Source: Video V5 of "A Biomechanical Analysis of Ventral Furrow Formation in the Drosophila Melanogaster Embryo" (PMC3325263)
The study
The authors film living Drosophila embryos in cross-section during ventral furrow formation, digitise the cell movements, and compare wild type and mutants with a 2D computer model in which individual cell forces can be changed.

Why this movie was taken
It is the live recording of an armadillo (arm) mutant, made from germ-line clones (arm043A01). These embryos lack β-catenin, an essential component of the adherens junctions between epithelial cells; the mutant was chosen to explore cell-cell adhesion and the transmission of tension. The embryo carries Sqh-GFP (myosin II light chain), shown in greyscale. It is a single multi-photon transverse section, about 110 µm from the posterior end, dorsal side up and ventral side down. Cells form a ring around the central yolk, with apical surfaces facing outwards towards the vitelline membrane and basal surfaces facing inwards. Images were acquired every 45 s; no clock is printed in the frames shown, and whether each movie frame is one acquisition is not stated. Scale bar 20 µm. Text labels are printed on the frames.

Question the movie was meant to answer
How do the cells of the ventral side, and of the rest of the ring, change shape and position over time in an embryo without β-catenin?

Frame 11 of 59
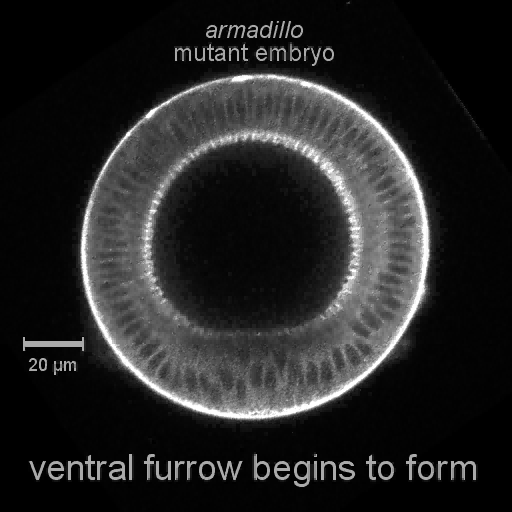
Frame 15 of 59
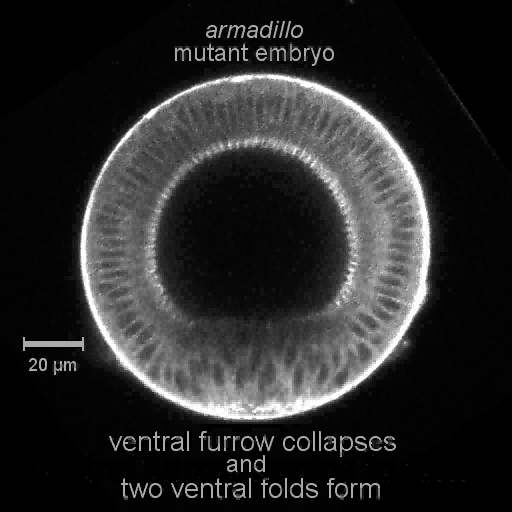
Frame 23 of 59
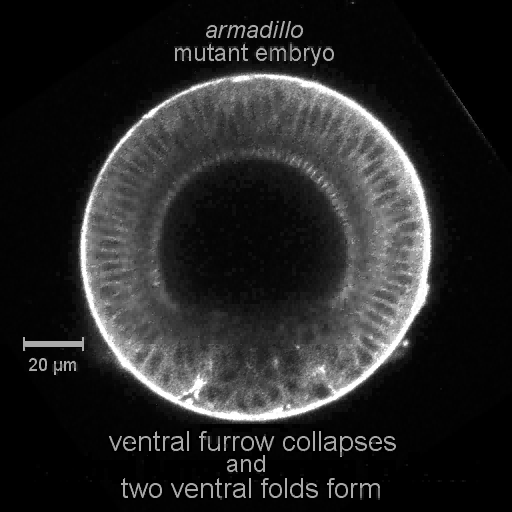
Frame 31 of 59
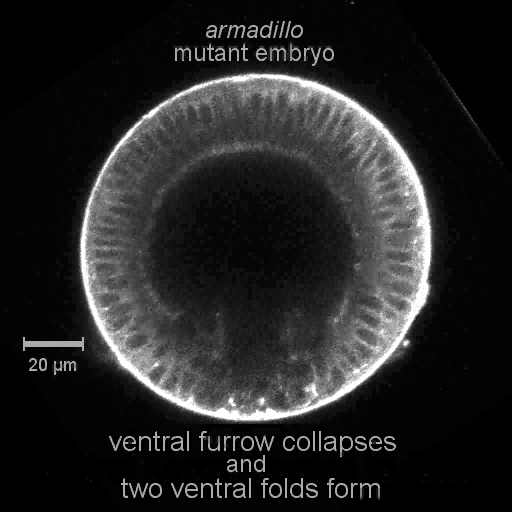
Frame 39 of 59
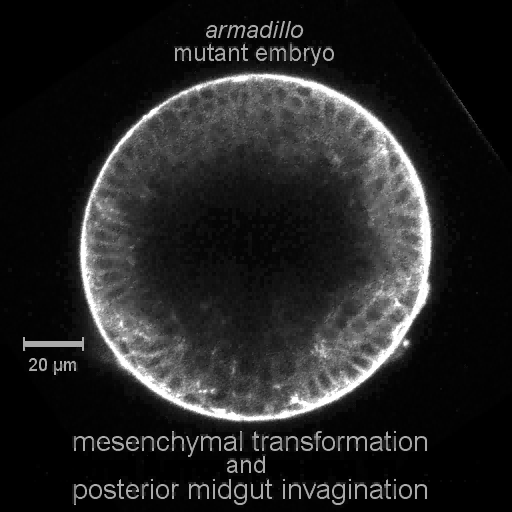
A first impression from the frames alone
Ectoderm converges ventrally only after the midline contraction has failed. Seen: flank nuclei shift only about 1-2 µm while the mesoderm contracts and splits, then about 7-11 µm toward the midline in frames 23-31, while lateral cells shorten by about 2-3 µm. Established: in snail mutants ectoderm can shorten and move ventrally without mesoderm invagination (PMC8896829). Inference: the delay fits an ectoderm-driven push that carries the two mesoderm groups inward, but pulling through residual contacts or axial flow could give similar displacement.

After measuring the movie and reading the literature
Fly flanks move ventrally after the furrow fails
In one fly embryo lacking β-catenin the belly furrow collapses, yet both flanks still slide towards the belly at close to the normal time, at about half to three-quarters of the peak speed of one wild-type embryo.

During normal Drosophila gastrulation the ventral mesoderm folds inward while the lateral ectoderm slides towards the ventral midline. This movie shows one embryo without β-catenin, whose midline contraction begins and then splits into two myosin-rich groups. Whether the flanks push the mesoderm in was not tested and cannot be, from one section of one embryo.

The movement is real: 10 of 10 tracked positions on both flanks converge. Angular cross-correlation, checked on a synthetic shift, gives 3.6-7.9 µm on the left and about 8-11 µm on the right over frames 23-31, against ≤1.5 µm over frames 9-15 and 0.4-3.1 µm over frames 15-23. The flanks move in opposite angular directions and the rim is stable. Lateral cells shorten from 27 to about 23 µm.

"Only after" needs correcting. Motion ramps up from about frame 17-19, while the midline is splitting. Fig. 5 panels match frames 15 and 23, making frame 23 the authors' time zero; in wild type it is frame 20. On that clock wild-type flanks rise about 1 min before zero; arm flanks 0.5 min before zero near the mesoderm and 1-2.5 min after it further dorsally, at 57-75% of peak speed. The movement follows midline failure largely because it is normally late.

For an independent ectodermal contribution: the single furrowless cta/t48 embryo still converges at 50-70° (0.68°/frame), and bnt, lacking germ-band extension, converges strongly. Against it: at 70-100° cta/t48 reaches only 0.27°/frame, a quarter of arm, after an earlier outward drift. In arm, ventral cells move first, before clear shortening, and the rise spreads dorsally, as a pull by the side folds predicts. Arm sectors widen while thinning at nearly constant area, but wild-type sectors gain about 15% area by the same method, so this does not exclude axial flow or growth. I put ectodermal drive at about 50% and fold pull at 40%.

The source paper describes collapse, rounding and later folds, and keeps ectodermal forces on in its arm model. No flank displacement was found in the passages read; Fig. 5a stops at frame 23, and Fig. S2c was not available. Ventral ectoderm movement without a working furrow is published for sna twi embryos (PMC4846315) and for snail and Rho1-inhibited embryos (PMC8896829). What is left as new is one arm embryo showing known behaviour, with a dorsal lag; since cta/t48 has a similar late dorsolateral rise, that lag is a weak lead.

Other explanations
1. Pull or sink by the two side folds through residual contacts (about 40% as main driver). For: ventral-to-dorsal order of rise, convergence before shortening, myosin-rich streaks into which neighbours move, and much weaker lateral convergence in cta/t48, which makes no folds at that stage; PMC11081494 shows mesoderm pulling in wild type and much reduced movement in twist. Against: cta/t48 still converges at 50-70° and published furrowless embryos converge (PMC4846315, PMC8896829). The decisive test, cutting flank from fold, cannot be run here.
2. Germ-band convergent extension / axial flow (about 8% for frames 23-31; likely contributor after frame 32). For: right flank texture breaks up at frames 35-38 and motion reverses by 38-40. Against: arm sector area nearly constant to frame 31 (but see the wild-type caveat), and bnt, lacking germ-band extension, converges at 1.80°/frame. A single section cannot measure axial flow.
3. Recoil of stored stress from early constriction (about 2%). PMC4846315 raises it. Against: early flank displacement in arm is small. Not testable here.
4. Drift, rotation or tracking artefact (<1%). Against: opposite motion of the flanks, stable rim, synthetic control.

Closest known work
PMC8896829 (opened, passages) is nearest. Figs 8-9: lateral ectoderm shortens at the normal time in snail mutants, and moves ventrally when apical constriction is blocked or while ventral cells relax after acute Rho1 inhibition. Same: flank convergence uncoupled from a working furrow, mesodermal fate intact. Differs: optogenetics or snail, not junction loss; no split into two mesoderm groups. Left as new: only the arm case itself and its dorsal lag.
PMC4846315 (opened, passages): sna twi embryos without furrow move lateral tissue ventrally by a reduced distance; cauterising it stops internalisation; bnt covered. No arm embryo in the text read.
PMC11081494 (opened, passages): mesoderm pulls ectoderm; ventral movement much reduced in twist. Supports the rival.
PMC9081377 (opened, passages): ectoderm as compressive input; no arm data in passages read.
PMC3325263 (source, opened): arm model with ectodermal forces on; no flank displacement found.
Not opened, search hits only: PMC11321041, PMC11006394, PMC11698047.

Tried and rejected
Automatic rim fits in the other movies were unstable because their rims are dim, so fixed circles were used. An automatic dorsal-height maximum gave t=0 at arm frame 22-24 and wild type 17-18.5; the authors' panels, matched by eye, give 23 and 20 and were preferred. With the automatic values (24, 18.5) arm minus wild type ranges from -1.3 min (50-70°) to +1.1 min (110-150°), so only a large delay is rejected. bnt and cta/t48 zeros are automatic only; bnt dorsal height is noisy near its maximum. Wild-type tracks at ±40-60° after about frame 25 and arm tracks inside ±40° after frame 23 enter the fold and were not used; cta/t48 after about frame 60 folds and was not used. The cta/t48 flanks first move outward until about frame 44. The area-conservation test failed in wild type. Searches for flank movement in arm or junction mutants found no report; a limited abstract search.

